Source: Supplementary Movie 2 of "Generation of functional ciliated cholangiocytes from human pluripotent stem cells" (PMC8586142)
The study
The authors differentiate human pluripotent stem cells into cholangiocytes, the epithelial cells that line bile ducts, and test their function, including that of the chloride channel CFTR. Cell clumps from day 49 monolayers are cultured in suspension, where they form hollow 3D cysts.

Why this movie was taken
It is part of a test of how cysts derived from the unmodified H9 human embryonic stem cell line respond to forskolin, a drug that raises cAMP, which can activate CFTR. By the methods, cysts are placed in a well of a 384-well plate in Hank's buffered solution, given 10 µM forskolin and imaged live at 37 °C. Single greyscale transmitted-light view, with no fluorescent marker. The printed clock runs from 0 to about 18 h (hours:minutes:seconds); 73 frames, so about 15 min apart, matching the methods. Whether clock zero is exactly when forskolin was added is not stated. Scale bar 200 µm.

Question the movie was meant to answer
What, if anything, happens to the cysts after forskolin is added, and when?

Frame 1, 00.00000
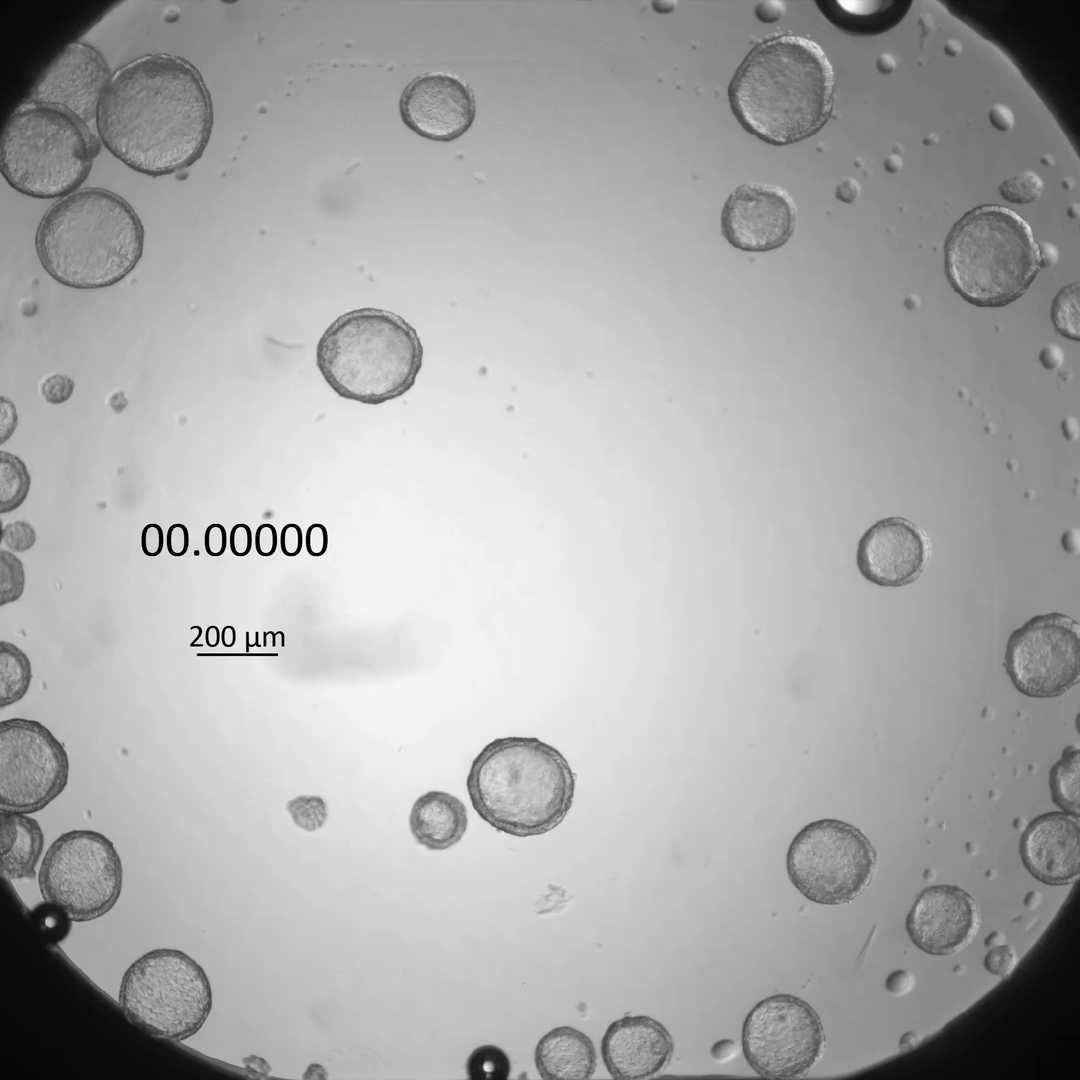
Each cyst is a closed epithelial shell of stem-cell-derived cholangiocytes around a fluid-filled lumen, a bile duct without an outlet. In native bile ducts, cAMP activates protein kinase A, which opens CFTR in the apical membrane; chloride, and bicarbonate partly through exchange, enter the lumen, and sodium and water follow. If these cells are polarised with the apical side inward, as is usual for such cysts but not shown here, forskolin should push fluid into the sealed lumen and stretch the wall. Swelling would therefore report net secretion, though only a CFTR inhibitor or a CFTR-deficient line could assign it to that channel.

At clock zero the cysts already hold fluid: most are round, with a smooth, continuous rim around a paler interior, and those fully in view span roughly 145 to 300 µm. They probably built this lumen by basal secretion during suspension culture, and their roundness suggests that the wall is sealed and under some pressure. Wall thickness varies: a small cyst in the lower part of the well has a thick rim around a narrow lumen, leaving it cells to flatten as it expands. A few small clumps show no clear lumen. This frame is the baseline; no response can be judged yet.

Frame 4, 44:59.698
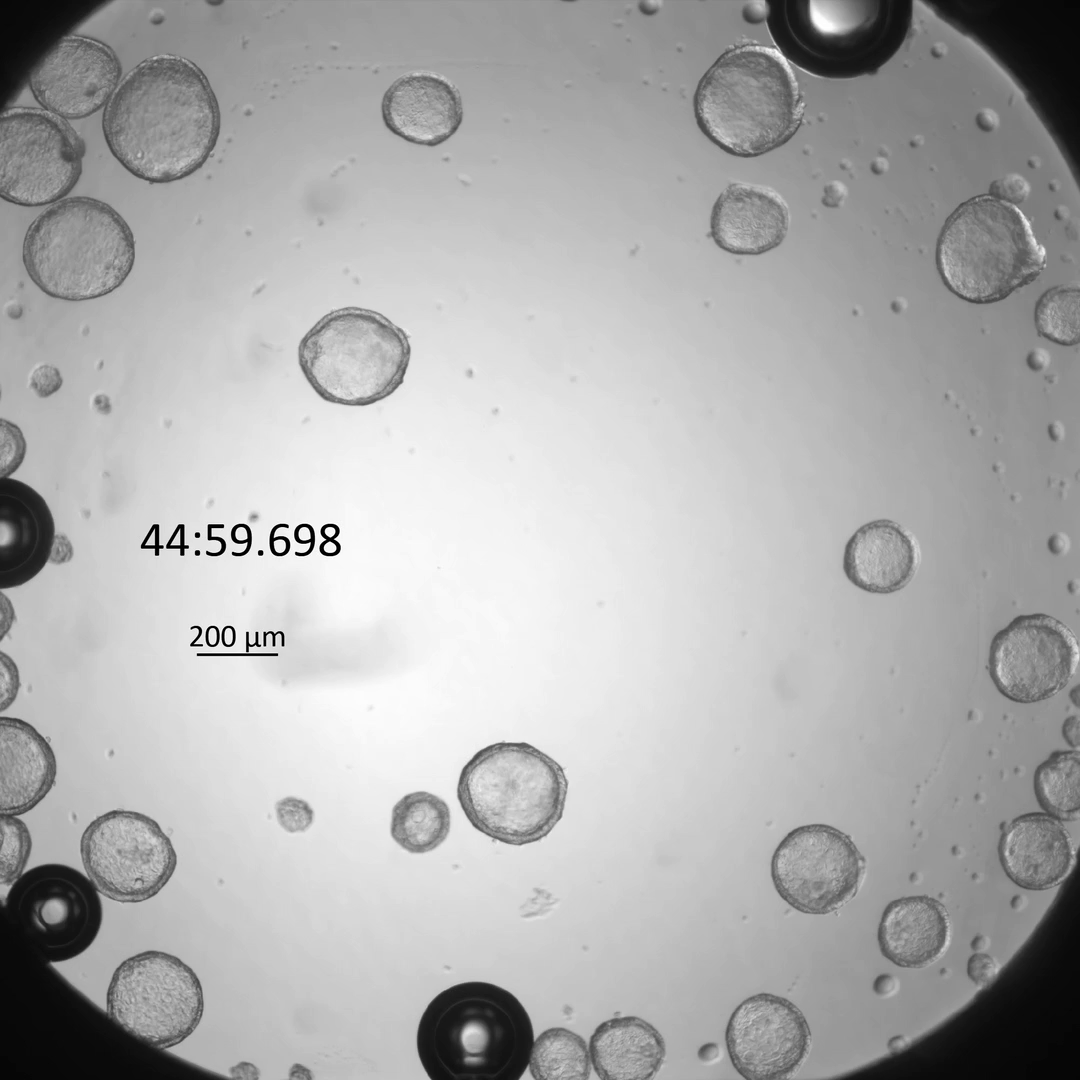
Within 45 minutes most cysts have begun to swell slowly, as expected if the cholangiocytes are now moving salt and water into a lumen with no outlet. Most clear-lumened cysts widen by roughly 2 to 6%, which as spheres means about 6 to 19% more volume, and several are already 2 to 4% wider in the first 15 minutes. The cyst near the lower-left edge gains more, about 9%, but it also turns as a bubble pushes against it, so part of this may be a change of view. The small clump without a lumen does not grow, which argues against a focus or magnification change.

Walls stay continuous and mostly still thick, so the cells have probably stretched little. The thick-walled small cyst widens by about 3 to 5%, much like its neighbours, though its lumen has not clearly opened. One cyst near the right edge develops a thick, creased bulge on one side, so its wall is probably folded or slack there and not yet drawn tight.

This timing fits cAMP-driven secretion, but osmotic adjustment to the buffer could contribute. A shift of the whole field and enlarging air bubbles, not cell migration, probably explain most cyst displacements.

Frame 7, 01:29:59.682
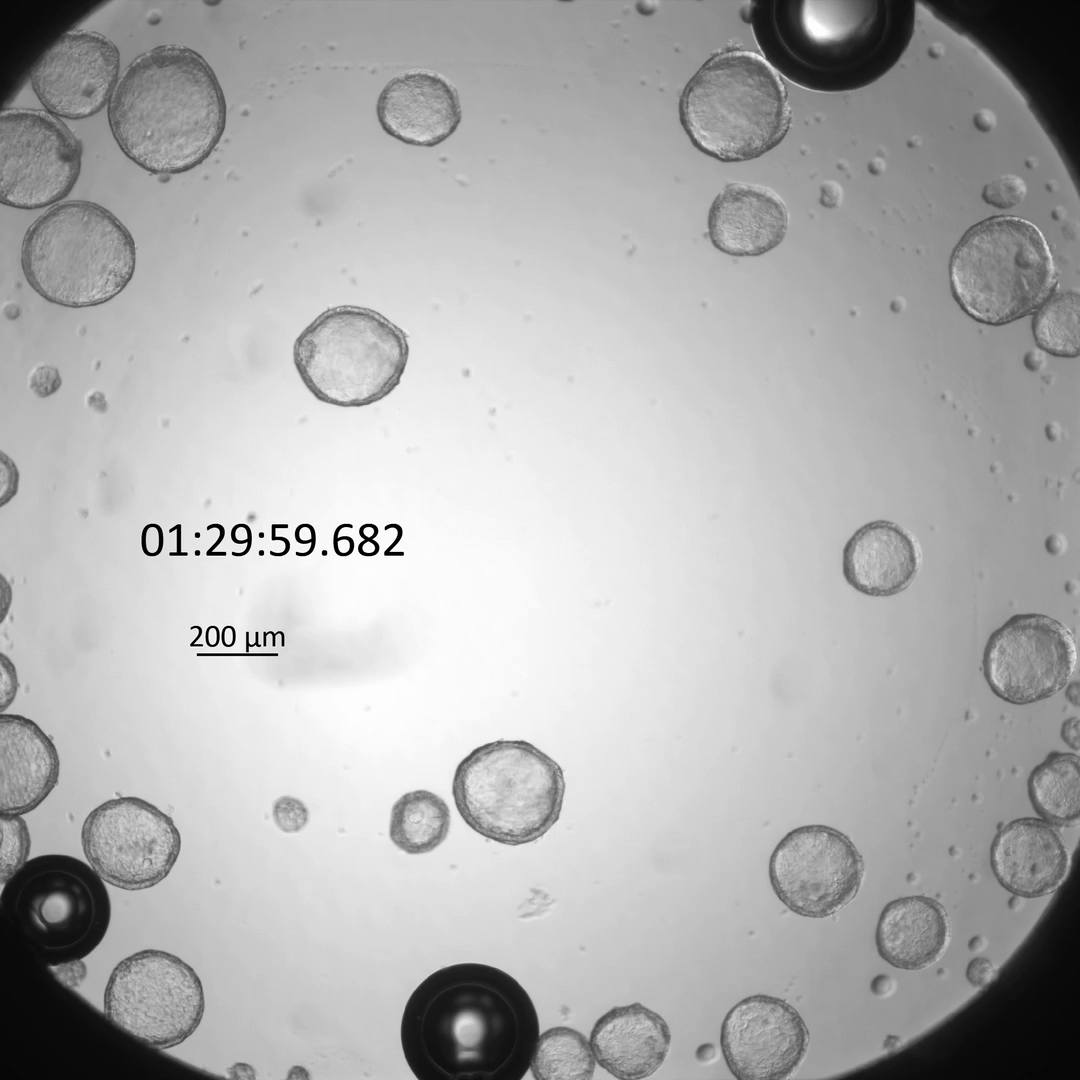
The cholangiocytes keep filling their closed lumens, but slowly: most clear-lumened cysts gain only about 1 to 4% more diameter, roughly 3 to 12% in volume, a gain no faster than in the first 45 minutes and probably slower. Two cysts near the upper right barely change, while the small lumenless clump still does not grow. Continued swelling at 90 minutes fits sustained ion and water secretion and makes a brief osmotic adjustment to the buffer less likely, though it does not identify CFTR as the route.

The thick-walled small cyst keeps pace, widening about 3%, and its pale lumen looks slightly larger, so its cells may be starting to flatten. It also becomes slightly oval while still clear of its larger neighbour. Other walls remain continuous, and no cyst visibly ruptures or collapses.

The cyst near the right edge still has a thick, creased patch of wall on the side facing its neighbour. A round dark spot now seen through the cyst stays put as the cyst slides over it, so it is probably a mark or droplet on the well and not cells attached to the wall.

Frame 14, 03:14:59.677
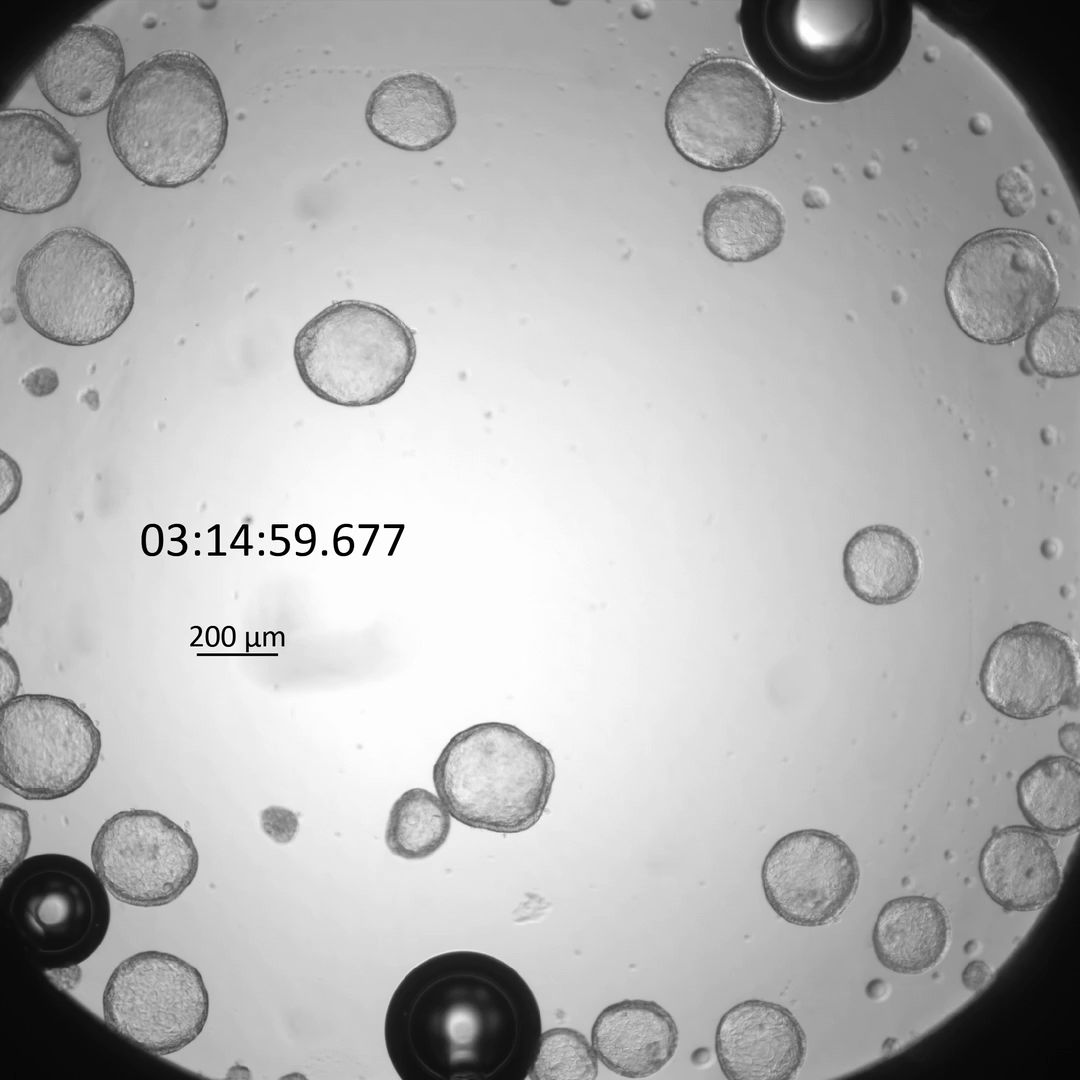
The cholangiocytes are still secreting more fluid than the cysts lose, at a roughly steady pace. Over these 105 minutes most clear-lumened cysts gain about 3 to 7% in diameter, or 9 to 23% in volume as spheres, close to the rate of the previous interval. Cysts on the right side of the well that had barely changed now swell too. Growth lasting past three hours is hard to explain by osmotic adjustment and suggests that the secretory drive has not run down.

Pressure now shows in the walls: the angular cyst in the upper left-centre becomes a smoother ellipse with a slightly thinner rim, and the creased patch in the cyst near the right edge largely smooths out. The thick-walled small cyst widens by about 8% and its lumen opens, so its cells are probably flattening. It elongates further, having begun before it touched its larger neighbour at about 02:45, so contact is not the only cause. No cyst ruptures.

The small lumenless clump turns dark and granular, with little size change. Its cells may be compacting or dying in nutrient-poor buffer.

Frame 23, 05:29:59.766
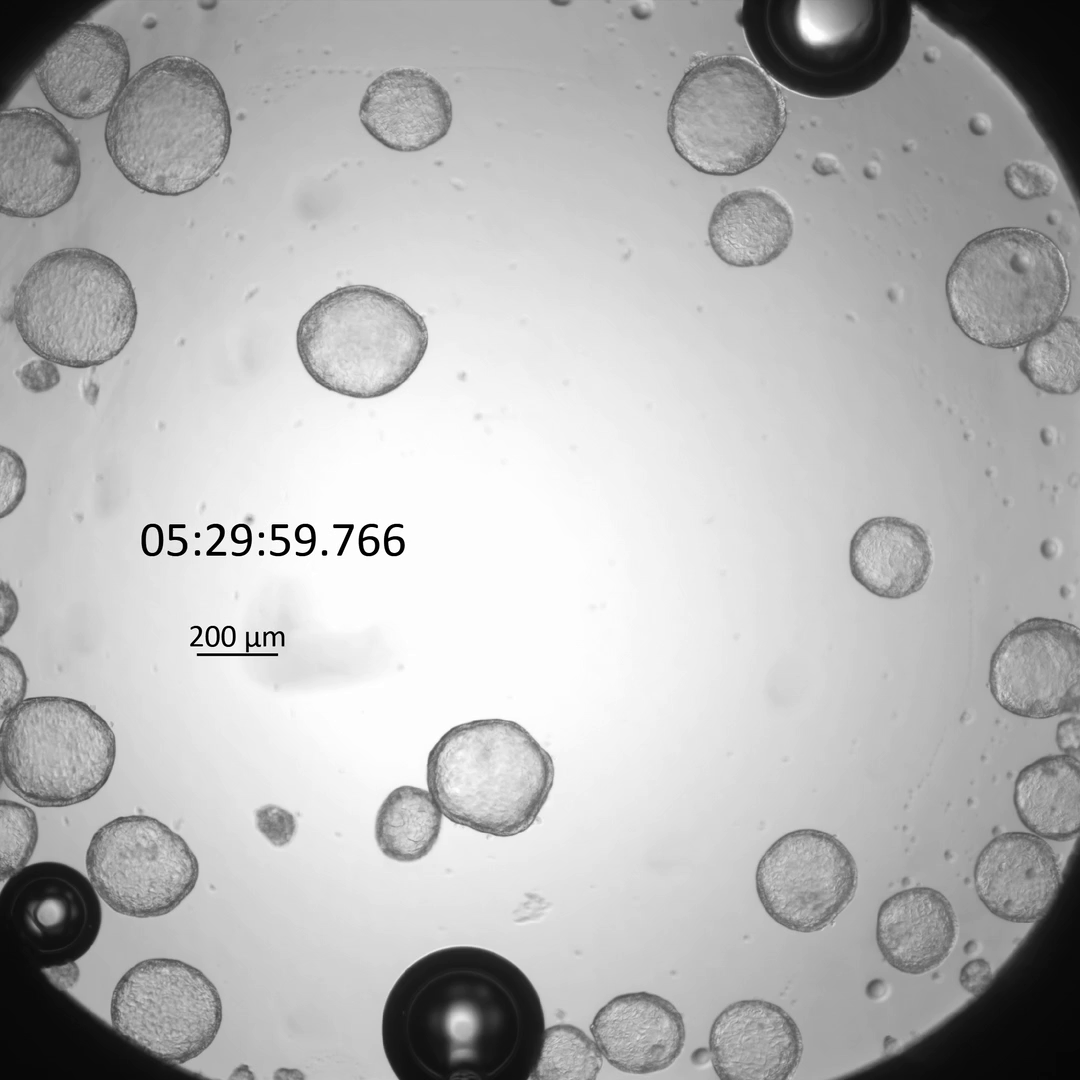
The cholangiocyte cysts are still taking on net fluid five and a half hours in, without a plateau. Over these 135 minutes most clear-lumened cysts widen by about 3 to 7%, or roughly 10 to 23% in volume as spheres, a slightly slower fractional rate than before. The gain is gradual, with no burst. Slowing could mean falling secretion, more back-pressure and leak, or simply more lumen to fill per wall cell; the frames cannot separate these.

The walls are giving way by stretching: the upper left-centre cyst grows about 7% and its rim thins further. The small thick-walled cyst also gains about 5%, and its rim now looks thinner, supporting cell flattening. Its larger neighbour swells but keeps blunt corners, so its wall probably yields unevenly. No cyst collapses.

The small lumenless clump becomes ragged, with loose bits at its edge. This weakens my compaction idea and favours cells loosening or dying, while the closed epithelia stay intact.

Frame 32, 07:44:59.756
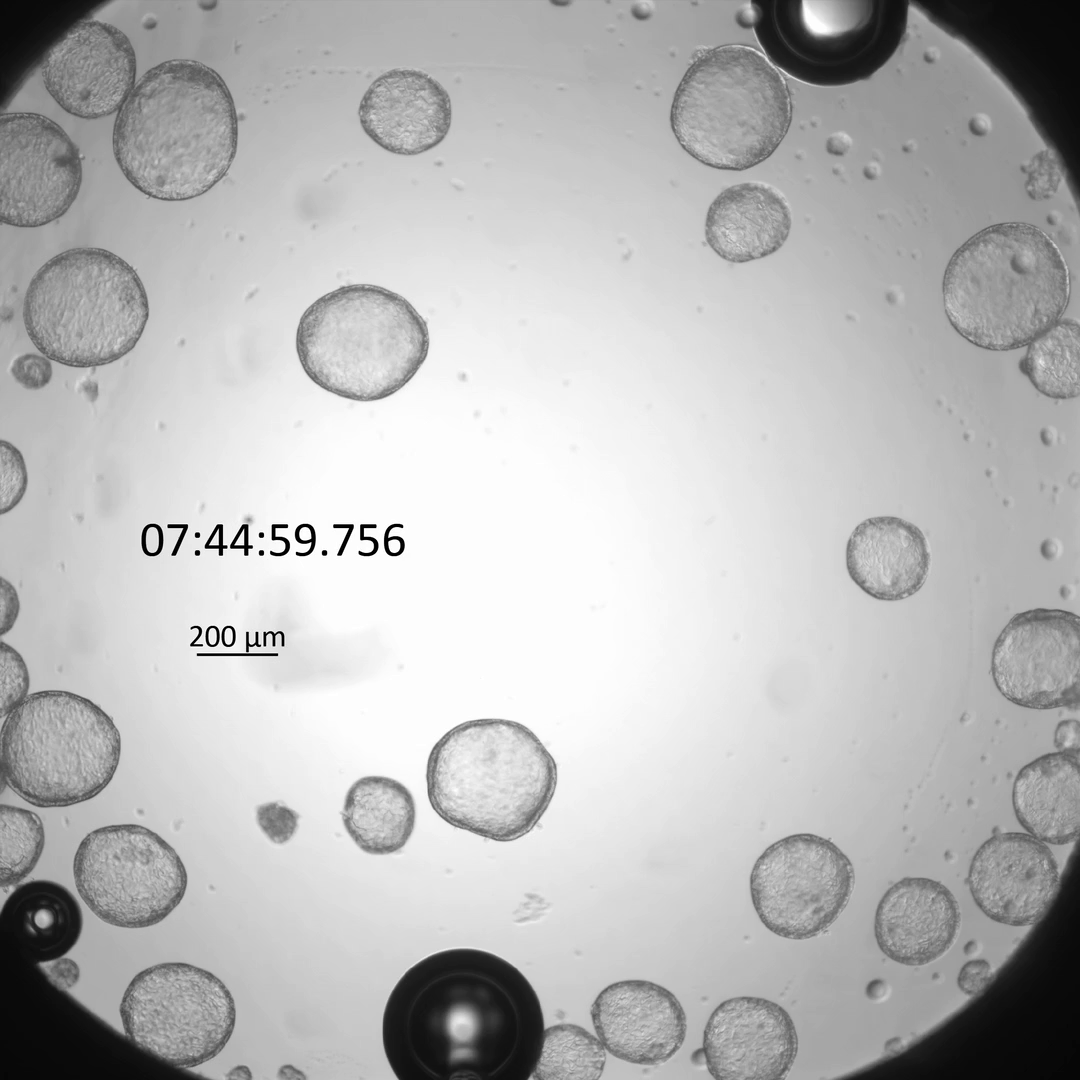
The cholangiocyte cysts still take on net fluid, but swelling slows and is becoming uneven. Over 135 minutes many gain only about 1 to 4% in diameter, roughly 3 to 13% in volume as spheres, and a few in the left part of the well barely change. The last interval, equally long, gave 3 to 7%. A constant inflow into lumens only 10 to 23% larger would slow much less, so filling more lumen per cell no longer explains it alone. Secretion may be running down in buffer, or pressure may be increasing back-leak and wall resistance.

The small thick-walled cyst is an exception: it widens about 7%, its lumen fills out and its rim thins, probably because its cells still have room to flatten. It separates from its larger neighbour after 06:30 and becomes rounder, so the two had not fused. It was already oval before they touched, so its rounding probably reflects filling of the lumen as well as release from contact. The neighbour's corners soften as its wall stretches. No cyst collapses, and the lumenless clump still does not grow.

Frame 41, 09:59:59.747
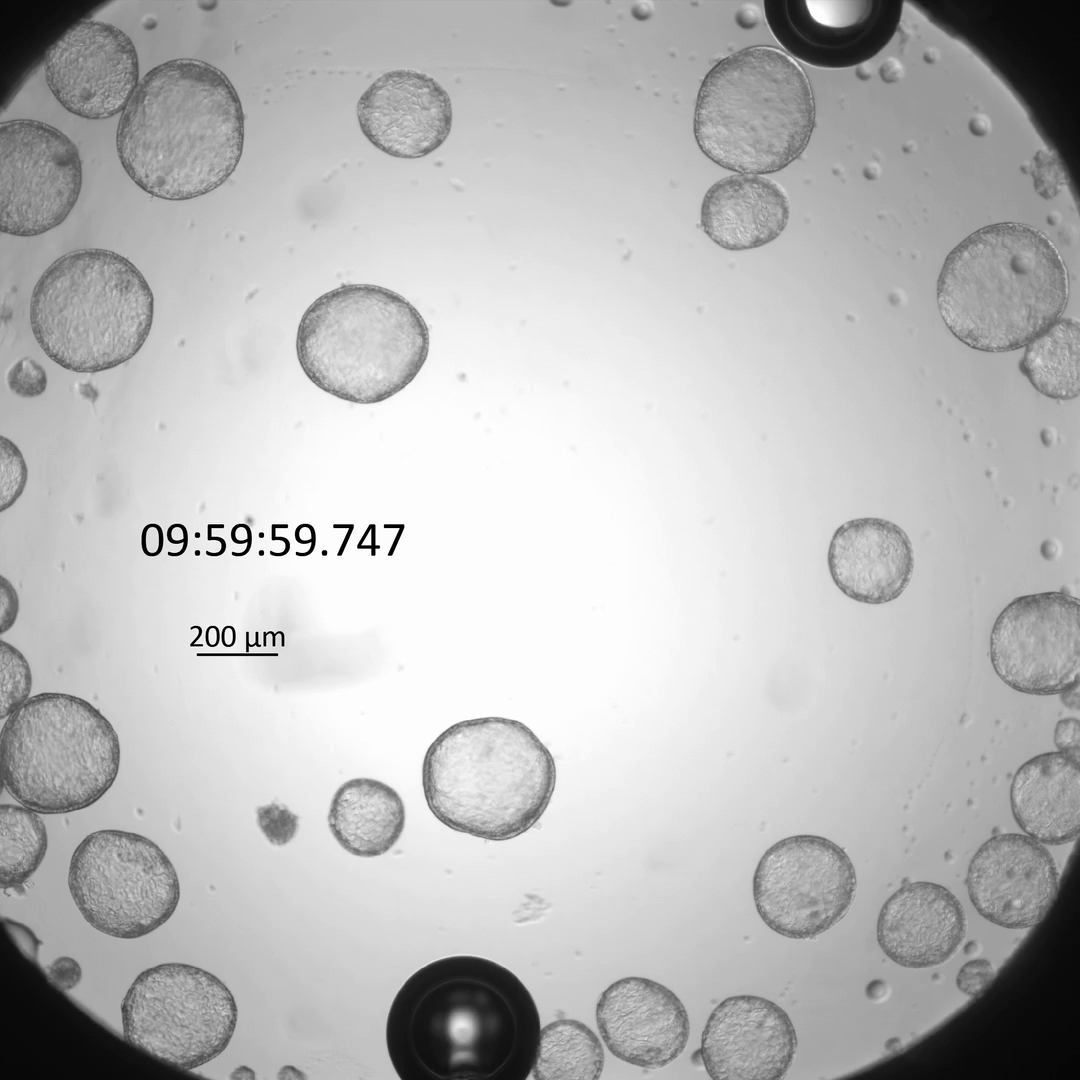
The cholangiocyte cysts are nearing a balance between fluid entering and leaving the lumen, though many still gain slightly. Most clear-lumened cysts widen by about 0 to 3% over these 135 minutes, typically 1 to 2%, or some 3 to 6% in volume as spheres. Several near the bottom of the well barely change, within measuring error. Nothing deflates, so the walls stay sealed and probably still secrete enough to offset leak; whether secretion has faded or leak and wall tension have risen remains open.

The small thick-walled cyst, last interval's exception, now gains only about 2% and becomes round with a thinner rim. Its cells have probably used up much of their room to flatten.

Near the upper right, two cysts come together by about 09:00. The smaller was already slightly oval before they met and changes shape and size little on contact, so they press on each other only weakly. A shrinking bubble beside them makes passive drift likelier than migration. The lumenless clump is unchanged.

